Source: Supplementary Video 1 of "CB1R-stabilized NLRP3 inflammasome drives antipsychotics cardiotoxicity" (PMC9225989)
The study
The authors treat mice and cultured heart muscle cells with antipsychotics (olanzapine, clozapine, quetiapine) and ask how these drugs affect the heart and its cells, using gene expression, protein, imaging and inhibitor experiments.

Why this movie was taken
It gives live morphological evidence for how cells respond to one drug. Rat H9c2 myocytes in culture were filmed from immediately after adding olanzapine (4 µM); one representative field, single panel. Grey is wide-field transmitted light, showing cell shape. Red is taken to be propidium iodide (PI), a dye that enters cells when membrane integrity is disrupted; the video caption does not name the colour. The printed clock (h:min:s.ms) runs from 00:00:00.000 to 07:49:59.388; the frame interval is not stated. Scale bar 75 µm. There is no untreated control in this file. The match to Video 1 rests on the supplied caption; the frames carry no drug label.

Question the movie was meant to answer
Do the shape, attachment and membrane integrity of the cells change during exposure to olanzapine, and if so how and when?

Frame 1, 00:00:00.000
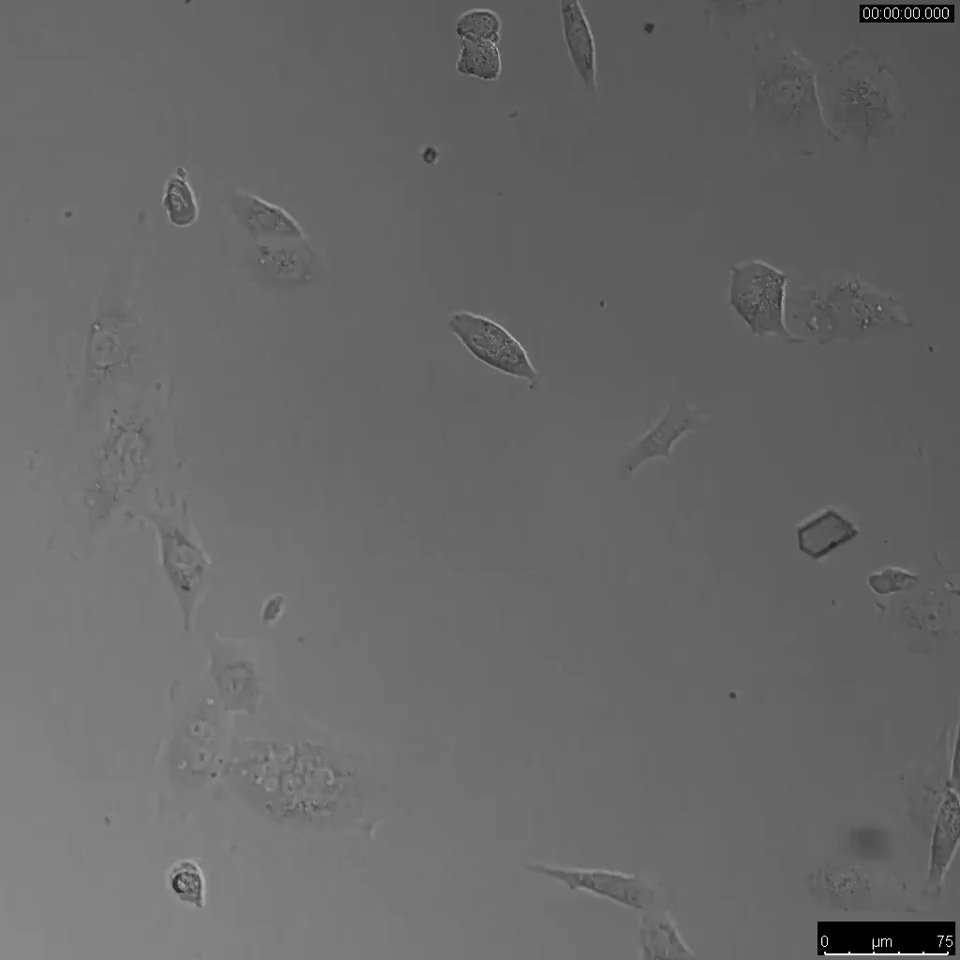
H9c2 cells are rat heart-derived myoblasts that still divide and do not beat, so they report on the survival of muscle-lineage cells rather than on contraction. Each cell stays flat because integrin adhesions grip the substrate while actin and myosin pull against them, and its ion pumps hold its volume behind an intact plasma membrane. Propidium iodide (PI) tests that barrier: an intact membrane excludes it, whereas a ruptured one lets it in to bind nucleic acid and fluoresce. The experiment asks whether olanzapine, just added, breaks adhesion, shape or membrane integrity, and in what order.

At time zero most cells are attached and none shows PI signal, so no membrane failure is detectable. The sparse culture is mixed: some cells are so thinly spread that they barely refract light, with granules clustered around the nucleus, while others are compact spindles or polygons with tapered tips. One broad cell in the close-up, roughly 90 µm across, holds many rounded, ring-like structures centrally, probably vacuoles or vesicles, which so early are unlikely to be drug-induced. A few small, rounded, refractile cells are already poorly spread; they may be dividing, newly settled or unhealthy, and so cannot be counted as drug responses.

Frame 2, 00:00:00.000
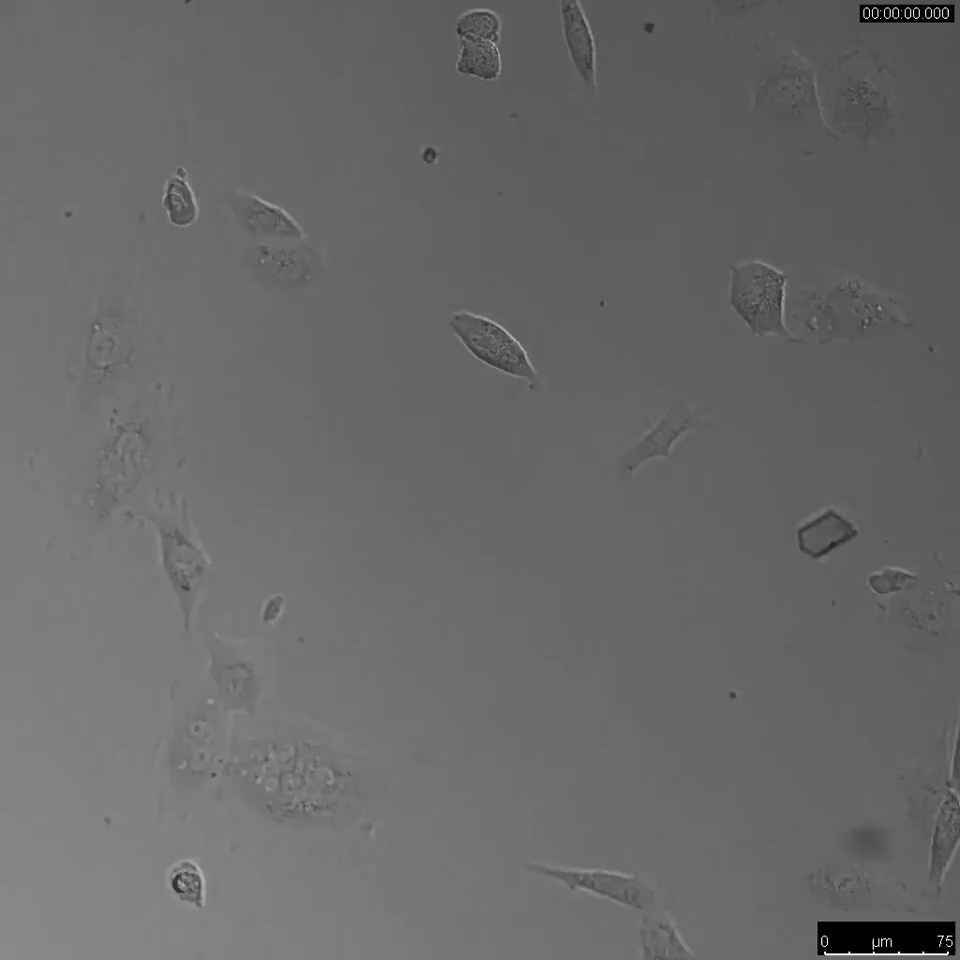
The H9c2 cells have not visibly responded, and none could be expected to, because the clock still reads zero and no biological time has measurably passed. Every cell keeps its outline and attachments, the large cell's vesicles sit in the same places, and no PI signal appears, so this pair only confirms the baseline. It says nothing yet about whether the cells tolerate olanzapine.

Two features matter for later reading. The closely apposed pair of compact, granular cells near the top edge could be daughters that have recently divided and not yet respread, or simply neighbours in contact; if they flatten later, that would favour division over injury. The sharply faceted, hexagonal outline to the right has no visible nucleus or granules and is probably a crystal rather than a cell, so it should be left out of any count of survival or detachment.

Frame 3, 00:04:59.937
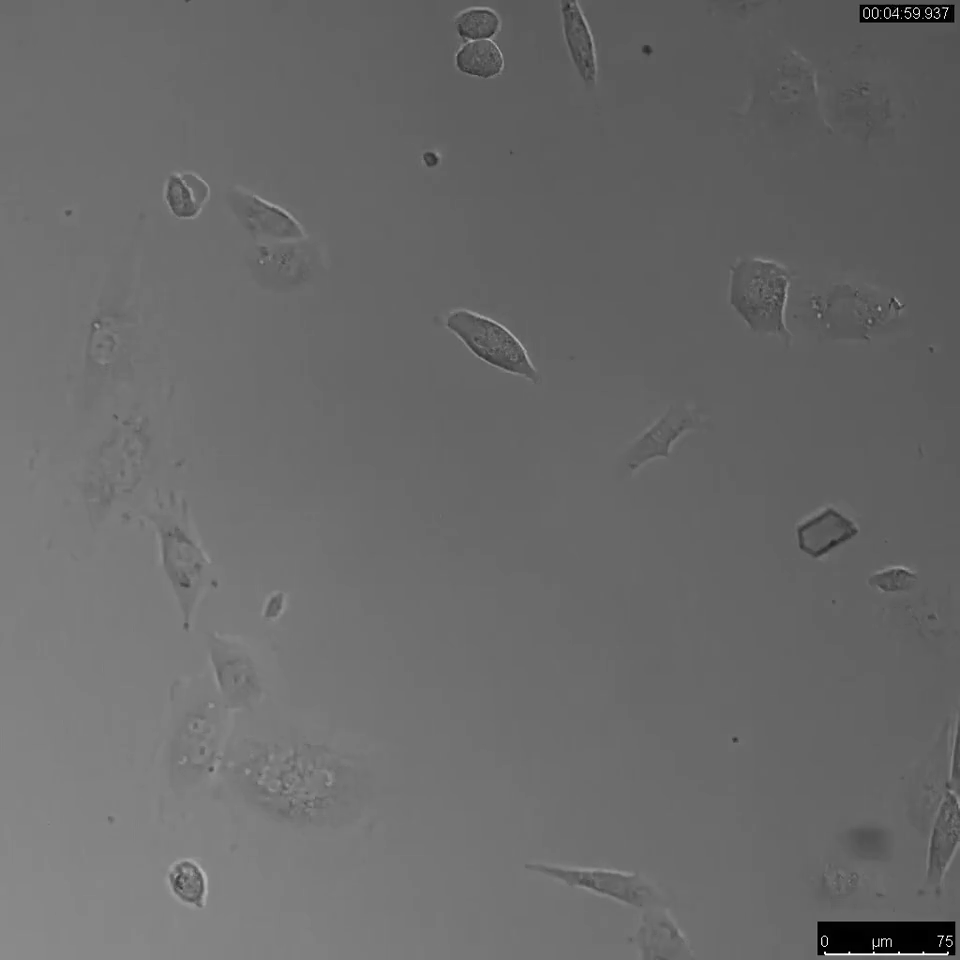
The cells keep their plasma membranes closed through the first five minutes, since none shows PI signal, but the most weakly attached ones are already changing shape. The small rounded cell at upper left, compact with a small knob at time zero, now carries a clear bulge some 15–20 µm across beside its dense, granular body. This looks like a large bleb: cytoplasmic pressure probably pushes out membrane that has come loose from the actin cortex, while organelles stay behind. Blebs can reseal or retract, and this cell was poorly spread at the start, so the bulge establishes neither death nor a drug effect.

The apposed pair near the top has rounded, with smoother outlines and a sharper cleft. They are not respreading, so division remains possible but unsupported, and reduced adhesion or higher cortical tension would fit too. Most spread cells stay attached; the fading of the thinnest cells' detail probably reflects a small focus shift, not loss of contents.

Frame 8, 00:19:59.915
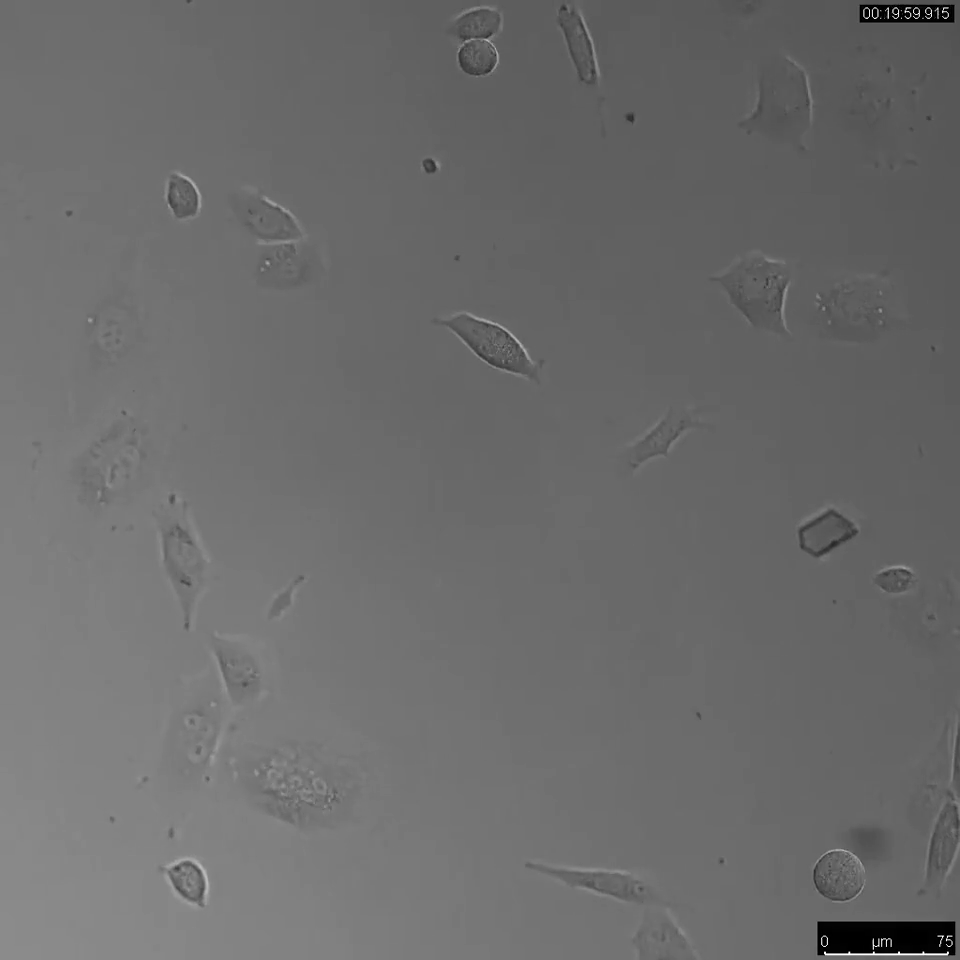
The H9c2 cells are still remodelling their adhesions and cortex actively, with membranes sealed: no cell shows PI signal at 20 minutes. Several extend rather than retract. The polygonal cell at right has pushed out a pointed process, the tiny spindle at left has elongated, and the rounded cell at lower left has gained an angular tip. This probably reflects actin-driven protrusion held by new integrin contacts, which needs ATP. The upper-left cell lost its bulge within five minutes and kept a compact body without PI, so the bleb was transient, probably reabsorbed, though shedding cannot be excluded.

The apposed pair now diverges: the upper cell is elongating and flattening while the lower has become a sphere, so "not respreading" no longer fits both. At lower right, a sphere about 30 µm across replaced a faint granular patch by ten minutes and has persisted. A spread cell may have rounded, for mitosis or through lost adhesion, or a floating cell may have settled into focus.

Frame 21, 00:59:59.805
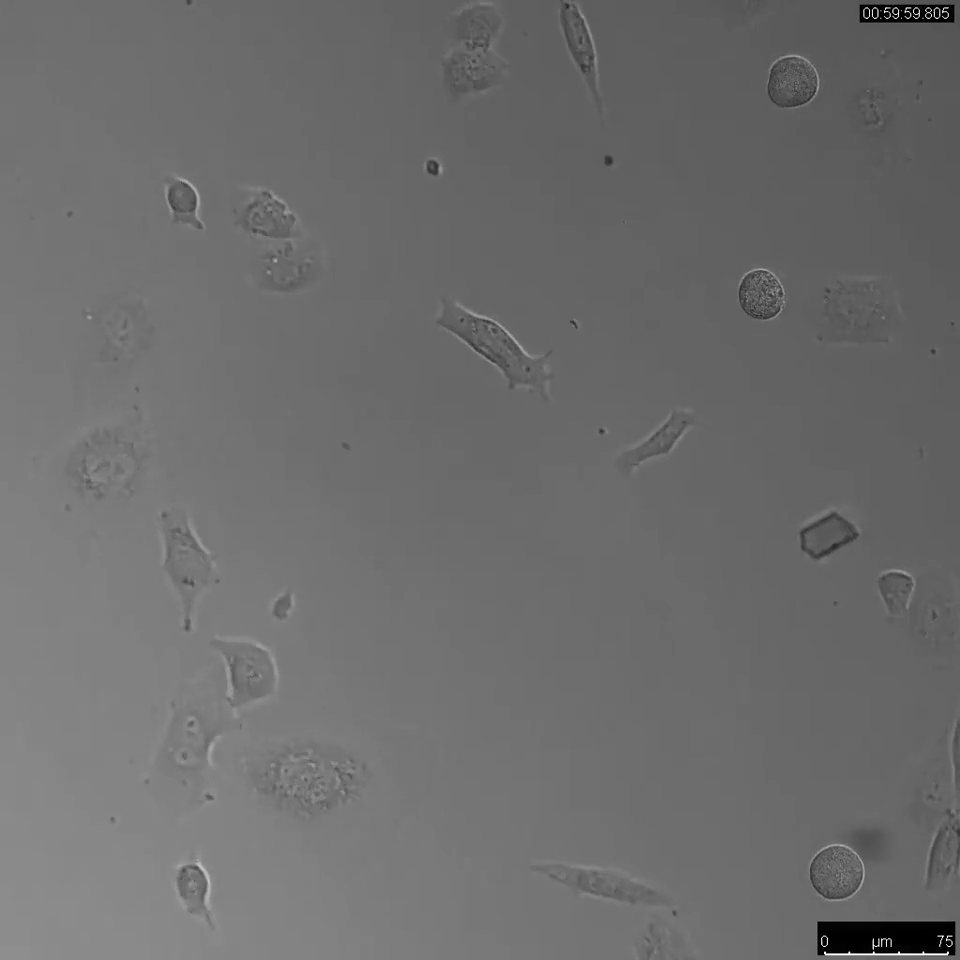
Two well-spread H9c2 cells let go of most of their substrate contacts and round into spheres about 30 µm across, still without PI signal, so shape and adhesion change before any detectable membrane failure. The upper-right cell rounds within five minutes after the last note. The polygonal cell below it pulls in its corners by 30 minutes and is spherical by 40, then becomes coarsely granular. Cortical actomyosin tension probably outpulls weakening adhesions. The pointed process of this cell had reached about 15 µm beyond its earlier margin, so it was a real protrusion, but its contacts did not hold once the cell contracted.

Mitotic rounding is possible, but no sphere shows a metaphase plate or cleavage, and the lower-right one has stayed round for some 50 minutes. Three spheres in so few cells suggests stress, though without a control the drug cannot be blamed.

The response is uneven: the central spindle broadens into fan-like ends. The lower cell of the apposed pair flattens from a sphere into a faint, granular cell. This probably reflects respreading, making division plausible again, although swelling and collapse could look similar.

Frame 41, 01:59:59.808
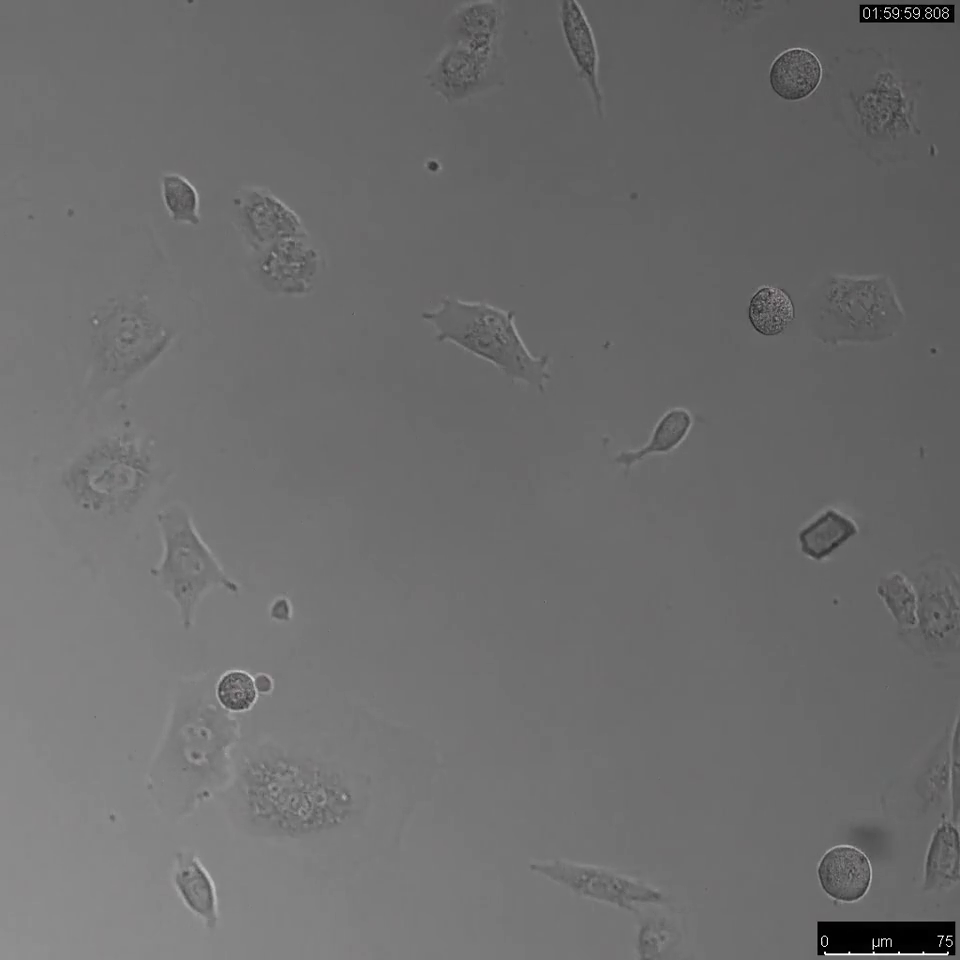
One H9c2 cell collapses abruptly while the cells touching or near it stay spread, so the failure is cell by cell rather than culture-wide. The fan-shaped cell at lower left holds its form until about 1 h 40 min. By 1 h 45 min it has torn loose into a dense, granular body with blebs on opposite sides, so the contraction takes five minutes or less, and by two hours it is a sphere about 24 µm across with one bleb. Cortical actomyosin probably contracts as adhesions fail, pushing membrane outward. Shrinkage with blebbing and no PI signal resembles early apoptosis, but regulated necrosis before rupture or reversible stress could look the same.

The three earlier spheres remain undivided and PI-negative, making normal mitosis less likely. The one at mid-right has shrunk slightly and briefly pushes out a bleb near 1 h 55 min, a sign that its cortex is also contracting unevenly. The small spindle at right has drawn its body into a teardrop with a retraction tail.

Others still build adhesions: the central cell widens with pointed edges, and the lower cell of the top pair gains an angular margin, supporting respreading over collapse.

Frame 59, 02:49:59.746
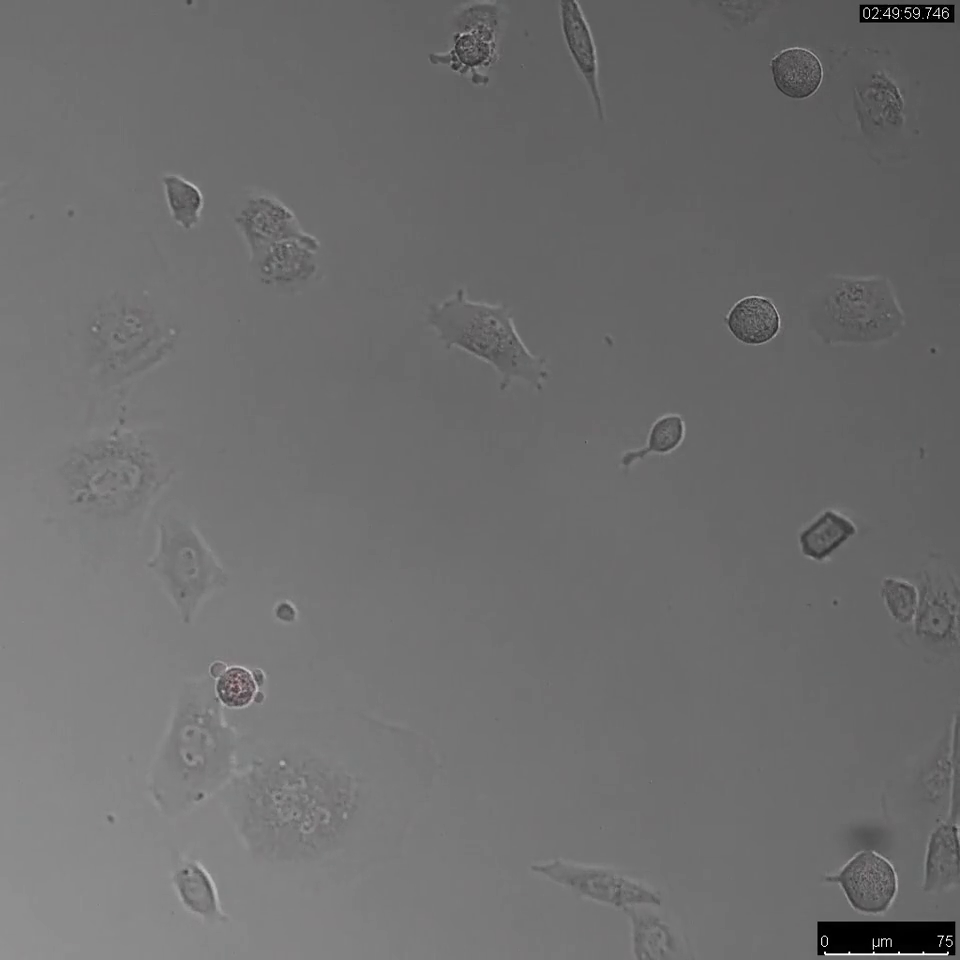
One H9c2 cell now loses its membrane barrier, giving the first clear PI signal in the movie. The lower-left cell resorbed its bleb soon after two hours and stayed a dense, PI-negative sphere until faint PI became evident around 2 h 45 min, as fresh blebs formed. Contraction thus preceded permeability by about an hour, without obvious swelling. That order fits apoptosis passing into secondary necrosis, but regulated necrosis remains possible; the patchy PI alone cannot show nuclear fragmentation.

A second cell, the lower of the pair at the top edge, collapses between about 2 h 40 and 2 h 45 min into a granular, PI-negative body with knobbly processes, probably retraction remnants and blebs. Its respreading gave no lasting protection.

The early spheres take another course: the lower-right one becomes angular and extends a process, while the mid-right one bulges again near 2 h 05 to 2 h 10 min, regains its outline and gains a small tip. Both may be re-engaging the substrate, but neither has flattened, so whether rounding committed them to death is still open.

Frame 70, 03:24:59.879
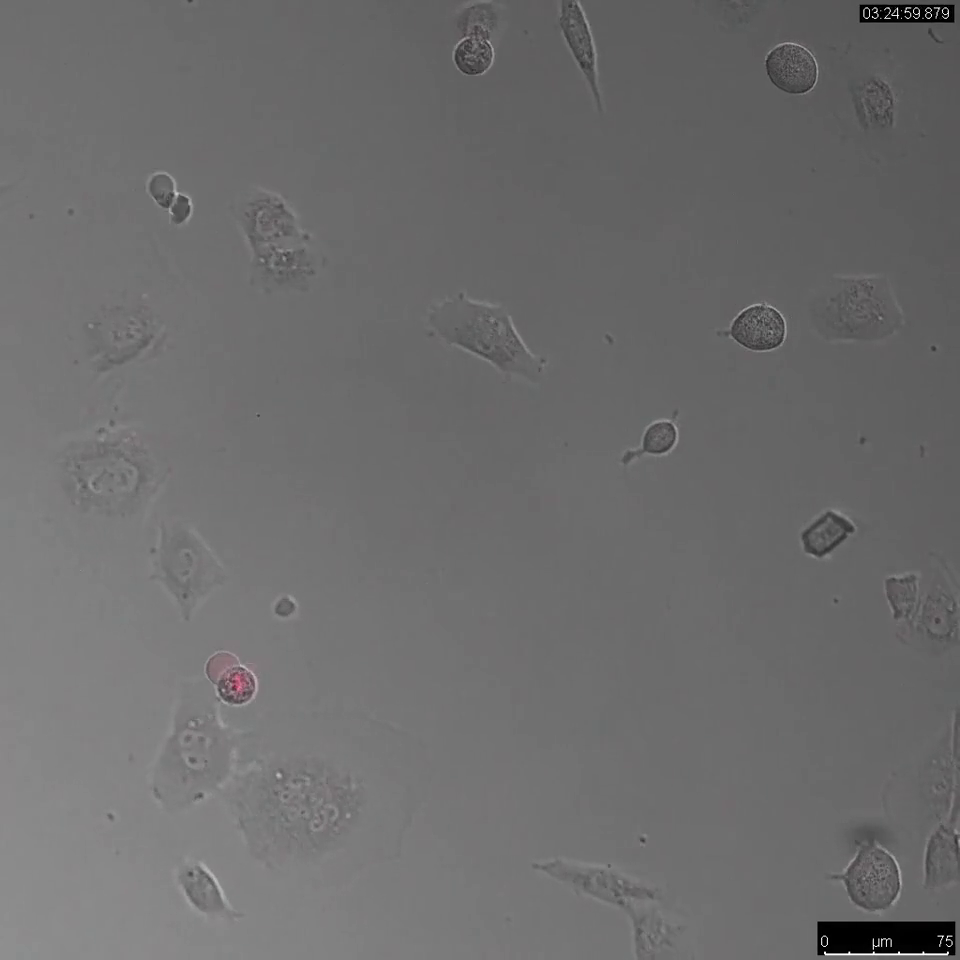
The first PI-positive H9c2 cell is now losing control of its volume as well as its barrier. Its PI signal strengthens steadily, consistent with continued dye entry, while one bleb swells from about 10 to 20 µm and the smaller ones disappear, perhaps by merging. The dense body stays about 24 µm across, so the swelling is local. Water probably follows ions into a bleb poorly supported by cortex. Diffuse PI there may mark cytoplasmic RNA or leaked nucleic acid, and the intact bleb outline suggests a leaky membrane rather than complete disintegration.

The collapsed cell at the top draws in its knobbly processes after about 3 h 15 min and becomes a PI-negative sphere, repeating the first cell's contraction stage. The upper-left cell, still anchored by short tails at 3 h 15 min, pulls them in and balls up by 3 h 20 min, then splits into a pale lobe beside a dense body. This is a detachment as well as a bleb, unlike its brief bulge at the start. Without PI, it could still reverse.

The lower-right sphere and the small teardrop cell each gain another process, and most spread cells remain attached, so the response is still uneven.

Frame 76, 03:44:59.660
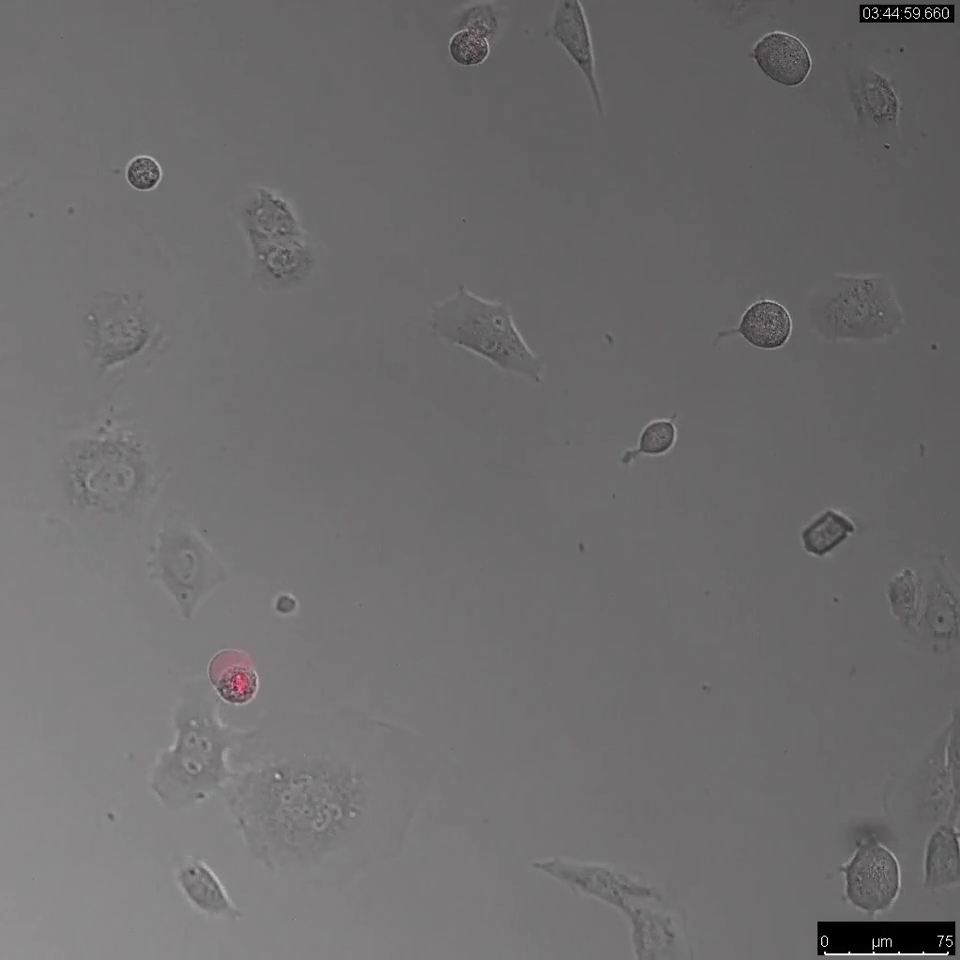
The upper-left H9c2 cell resolves its second bleb with its membrane still excluding PI, but it has lost its anchorage. The pale lobe shrinks by 3 h 30 min, and by 3 h 35 min the cell is a single sphere about 20 µm across, lying nearly 30 µm from where it had been attached, which then turns coarsely granular. Regrowing actin cortex probably pulls the bleb back, but the cell does not respread, so reversing a bleb is not the same as recovery.

The first PI-positive cell keeps swelling: its bleb widens from about 20 to nearly 30 µm and merges into one rounded outline with the dense body, while PI strengthens in both. This fits continuing water and dye entry through a leaky but still continuous membrane. The collapsed cell at the top, an hour after contracting, carries at most a trace of PI that cannot be told from the slightly redder background, so membrane failure is not established there.

Elsewhere adhesion is still dynamic. The mid-right sphere's process becomes longer and thinner, whereas the lower-right one shortens its process, weakening the case that it is respreading.

